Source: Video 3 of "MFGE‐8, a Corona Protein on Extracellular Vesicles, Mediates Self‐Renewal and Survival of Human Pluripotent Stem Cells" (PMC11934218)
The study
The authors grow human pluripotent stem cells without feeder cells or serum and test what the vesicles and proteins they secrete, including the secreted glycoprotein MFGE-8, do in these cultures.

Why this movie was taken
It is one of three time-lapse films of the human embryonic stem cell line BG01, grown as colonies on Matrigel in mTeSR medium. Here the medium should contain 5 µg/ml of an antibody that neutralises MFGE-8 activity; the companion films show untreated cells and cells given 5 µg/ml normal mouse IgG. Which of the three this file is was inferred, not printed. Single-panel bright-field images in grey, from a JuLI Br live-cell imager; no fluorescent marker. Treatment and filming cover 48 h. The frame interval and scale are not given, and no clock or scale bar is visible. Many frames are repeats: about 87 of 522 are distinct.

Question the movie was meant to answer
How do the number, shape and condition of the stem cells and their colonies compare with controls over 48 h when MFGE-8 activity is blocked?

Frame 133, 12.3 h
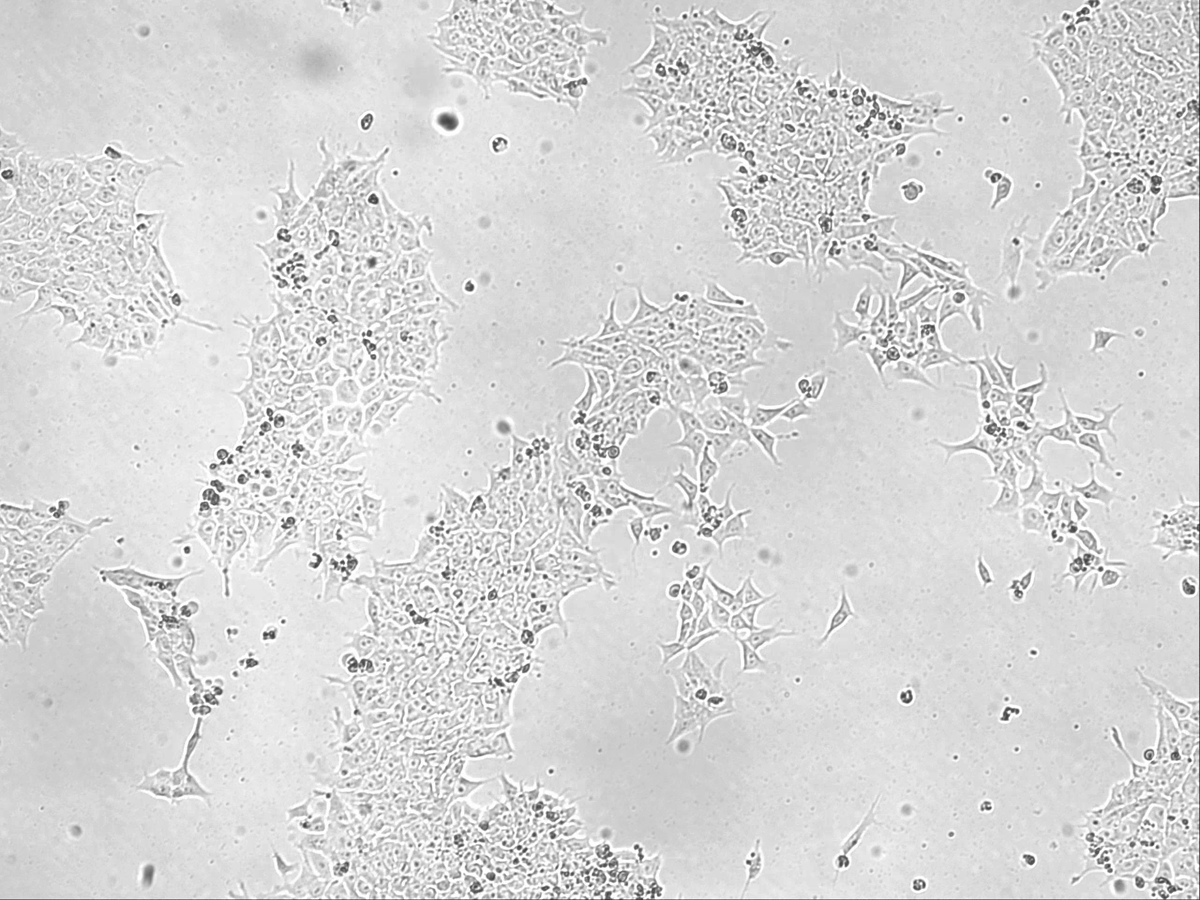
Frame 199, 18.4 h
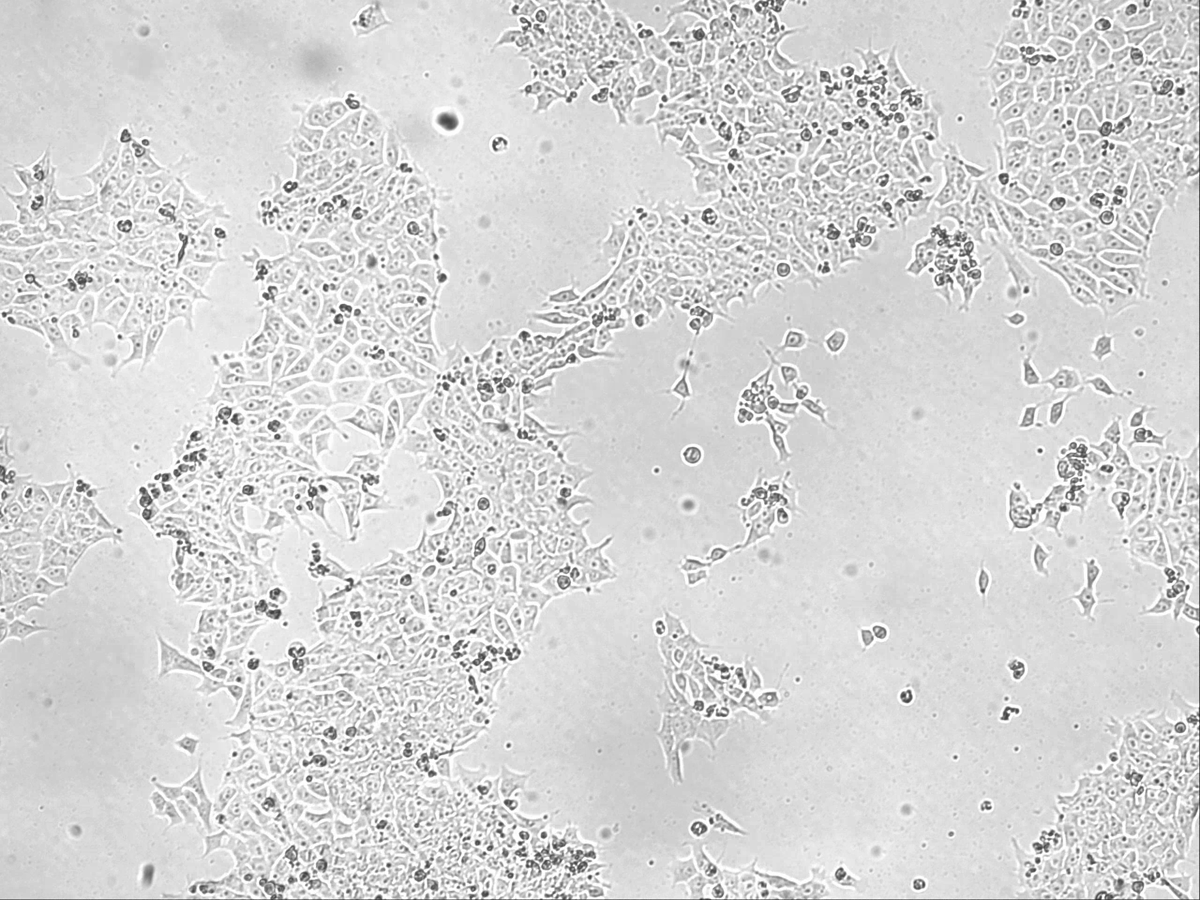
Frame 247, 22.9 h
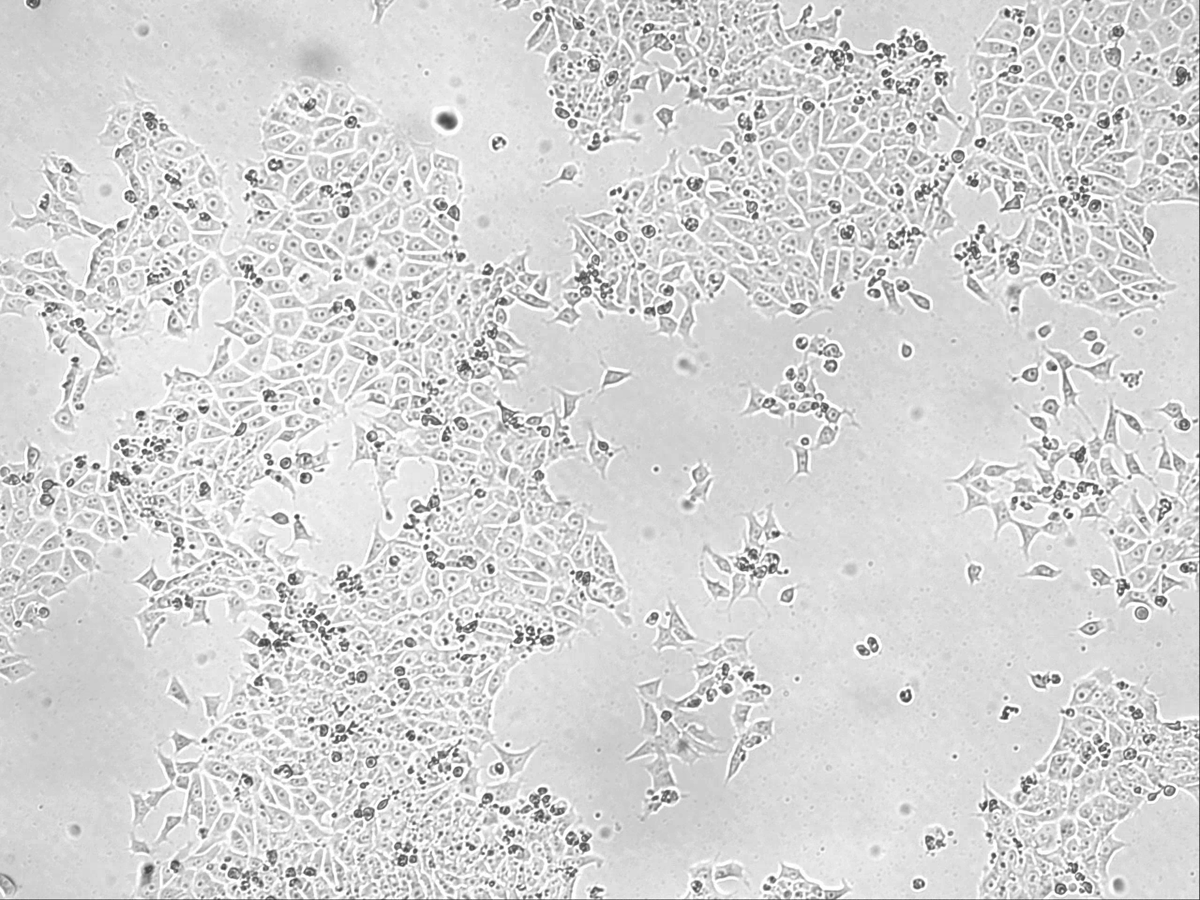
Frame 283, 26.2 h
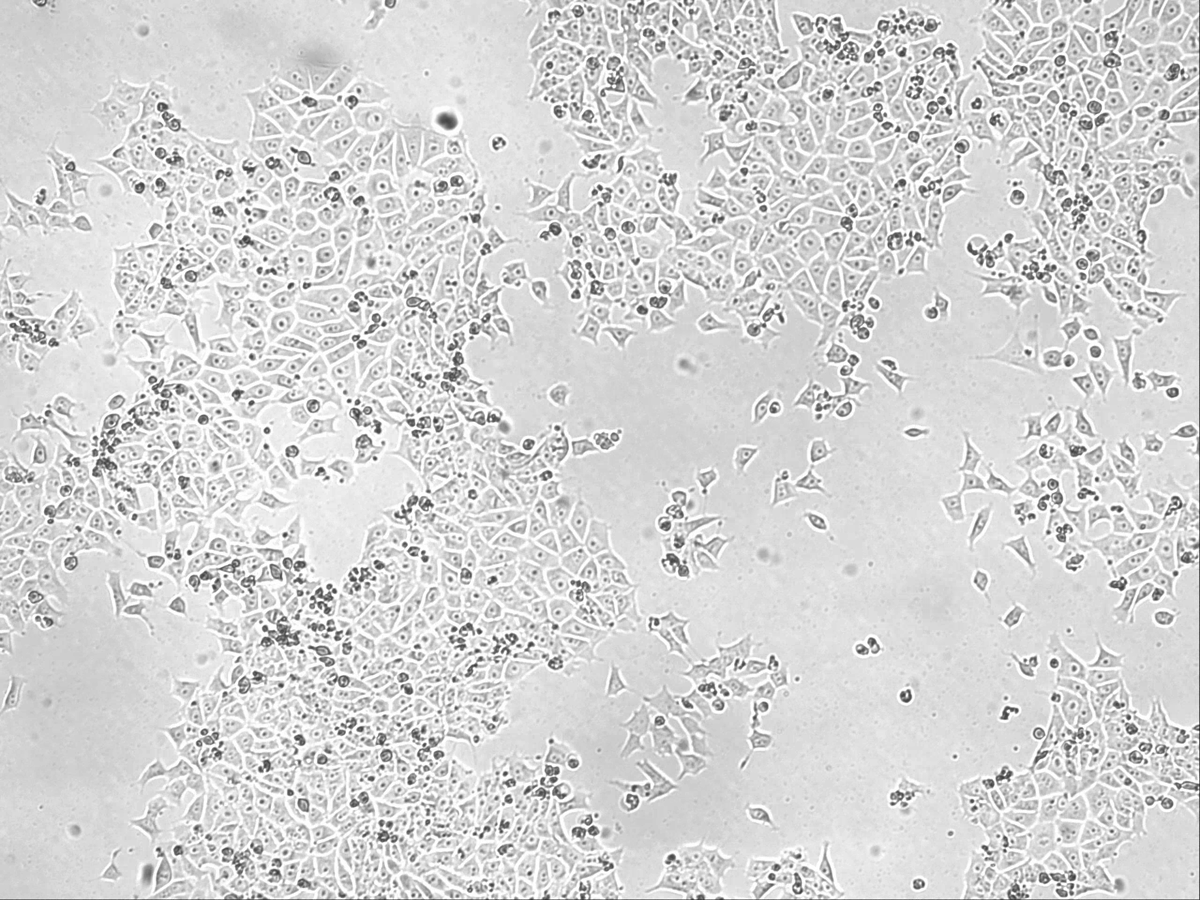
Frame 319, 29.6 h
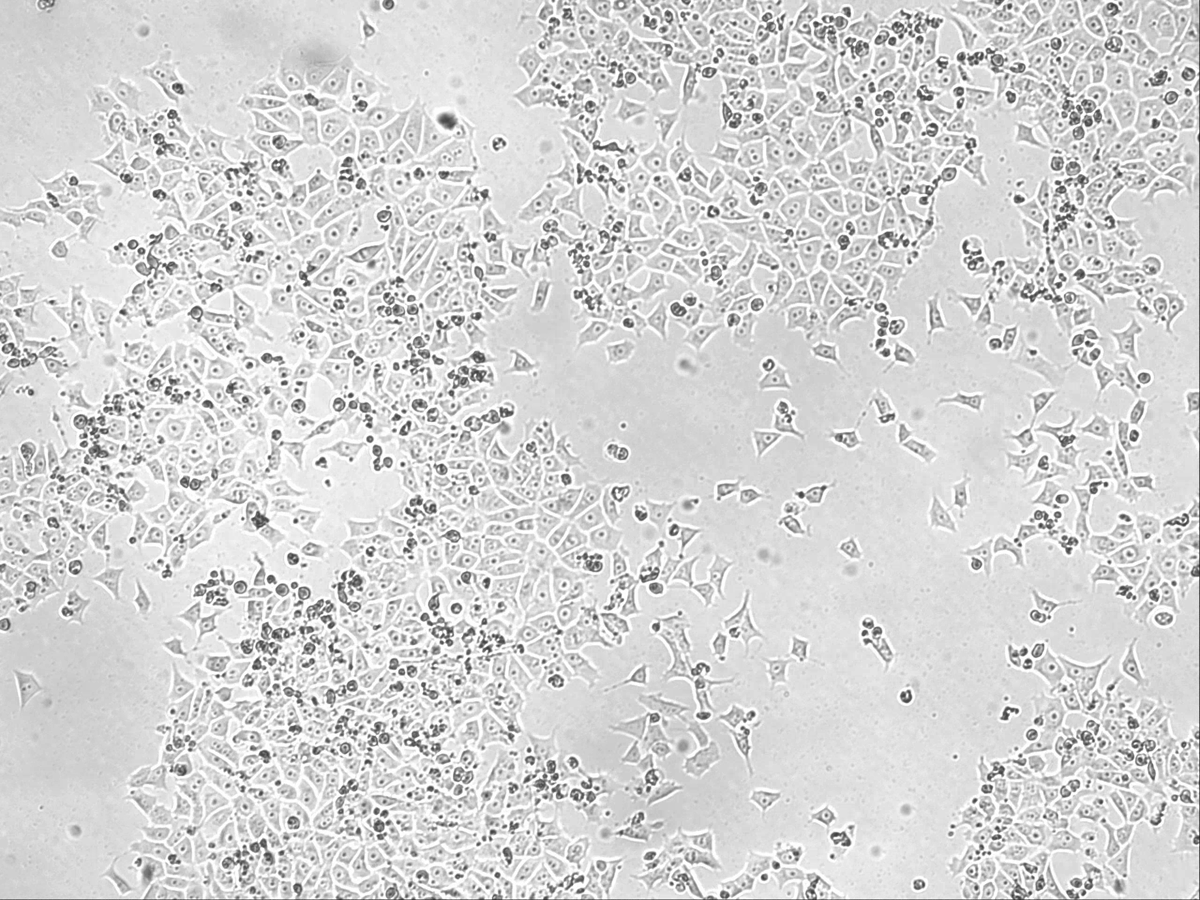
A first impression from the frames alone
Cell flattening starts in one patch and appears in other colonies hours later, before the sheets break up. Seen: at about 12 h a patch of broad polygonal cells with bright borders appears inside the rectangular colony, while cells nearby and in the lower colony are still small and packed. Broad cells fill much of that colony by 15-18 h, reach the upper and far-right sheets by about 20-23 h, and appear in the lower colony around 24-26 h. Widespread breakup follows after about 31 h. The notes record flattening, but not its focal start or its order across colonies. Inference: cells may cross a threshold set by density, tension or a lost compaction signal, so lower-density colonies flatten first. Early differentiation is another possibility. A general loss of integrin grip would predict less spreading, not more.

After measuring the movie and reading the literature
Stem-cell colonies loosen at staggered times
In the one film that appears to show stem cells treated with an antibody against MFGE-8, tightly packed cells turn into broad cells with bright outlines in one of six colonies at about 14 hours and in the others hours later, neither control film shows this change, and what sets the order is not known.

Pluripotent stem cells normally grow as tight sheets in which single outlines are hard to see. In the film that should carry the MFGE-8-blocking antibody, these sheets change before they fall apart. Three needed tests were unavailable (a second treated film, junction and stem-cell markers, MFGE-8 added back), and one that I ran went against the finding: within the first colony, points that change early are no more clustered than chance (94 points). A patch of broad polygonal cells is plain to the eye at about 12 h beside the concave edge of the rectangular colony, but a focal start is not established.

What holds is the stagger between colonies. I used a texture length scale that masks dead cells and responds to magnification. It climbs in this film and stays flat or falls for most of both others. The rectangular colony crosses a fixed level at about 13.6 h, before 5 of 5 other regions, which follow between about 18.6 and 24 h. Points carried along with the moving cells give the same leader: at frame 159, 83 of 120 in that colony had crossed, against 25 of 283 in the other five together. That colony did have a head start, with 26 of 130 points already above the level at frame 87.

The proposed density threshold is not shown. The rectangular and far-right colonies began with alike texture yet differ by about six hours. The dense lower colony is late to become broad, but measured against its own baseline it begins before the upper and far-right sheets. With five or six colonies no correlation reaches significance, so density is unproven rather than excluded. Stretch and light explain little.

'Flattening' is one reading. Bright outlines come with gaps opening between cells, so loosening of contacts may matter as much as spreading; bright field cannot separate them. Spreading is therefore weak evidence against disturbed adhesion: stem cells with integrin or FAK signalling blocked either detach and die or survive with a changed shape (PMC4983079).

The paper reports prominent morphological changes within two days, a mesenchymal-like shape, and EMT and apoptosis genes at 24 h; its cyclin transcripts fall by 12-24 h. Figures 4-8 contain no time course by colony; the Fig. S3a image could not be opened. What is left as new is the timing and order in six colonies of one film whose identity is inferred. The cause is untested.

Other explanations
1. Starting-density threshold (first reader). For: densest colony reaches 1.65 late. Against: six colonies, start scale vs onset rho -0.43, p 0.40; five colonies with followed points, rho -0.70, p 0.19; with own-baseline onset +0.14 to +0.49 and -0.11, all non-significant. Rectangular and far right start alike (1.55) yet differ by about 6 h. Tile-level rho -0.69 favours it but is inflated by circularity and edge tiles. With n = 5-6 it is unproven, not excluded; about 20%.
2. Local stretching. For: free edge and gap beside the patch. Against: area change over frames 111-159 is 1.20 in the patch, 1.32 in the still-packed lower colony (flow not validated by hand). About 15%.
3. Light exposure. For: the first colony is in the brightest area (229-230 vs 212-213 in two later sheets). Against: left and lower (223, 222) also bright but later; tile rho only -0.16; controls intact in their brightest zones. About 7%.
4. Focus, debris or contrast artefact. For: 1 px blur raises the metric as much. Against: the change is staggered colony by colony with sharp outlines; main-film debris rho 0.0-0.11, and the rectangular colony stays first with a wider mask. About 3%.
5. General toxicity of the preparation, or a bad well. Not excluded by two control films; fibroblasts and MSCs were tested in Fig. S4 (legend only). About 15%.
6. Spontaneous differentiation. Controls stay intact. About 7%.
1-3 concern the order, 4-6 the change itself; they overlap and do not sum to one.

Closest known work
PMC11934218 (opened; source): same treatment and end state; new here is only the time course and the colony order.
PMC4983079 (opened; nearest outside paper): beta-1 integrin or FAK block in hESCs gives detachment and apoptosis, and the survivors differentiate with changed morphology; anti-alpha-v-beta-5 on vitronectin gives aggregates. Same adhesion pathway and two outcomes; differs in perturbation, and no colony-by-colony timing in the passages read.
PMC4743914 (opened): time-lapse features of healthy, unhealthy and dying hESC colonies over 48 h; differs in toxicant (smoke) and uses whole-colony features.
Not opened, openings only: PMC5428320 (E-cadherin block in hiPSC colonies), PMC2636874 (cilengitide and endothelial junctions), PMC5399622 (asynchronous exit from pluripotency, mouse).

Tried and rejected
Focal nucleation: spatial clustering test negative. Density order: not demonstrated. Illumination and stretch: not supported. Bright-ridge index: did not separate treated from control well. Watershed cell areas: median areas rose little and were unreliable in packed cells; the large bright-rimmed fraction peaked in the patch (0.31) but control other2 left also reached 0.25, a result against the claim that led me to drop this measure. The debris-rich bottom of the lower colony was left out of the order.

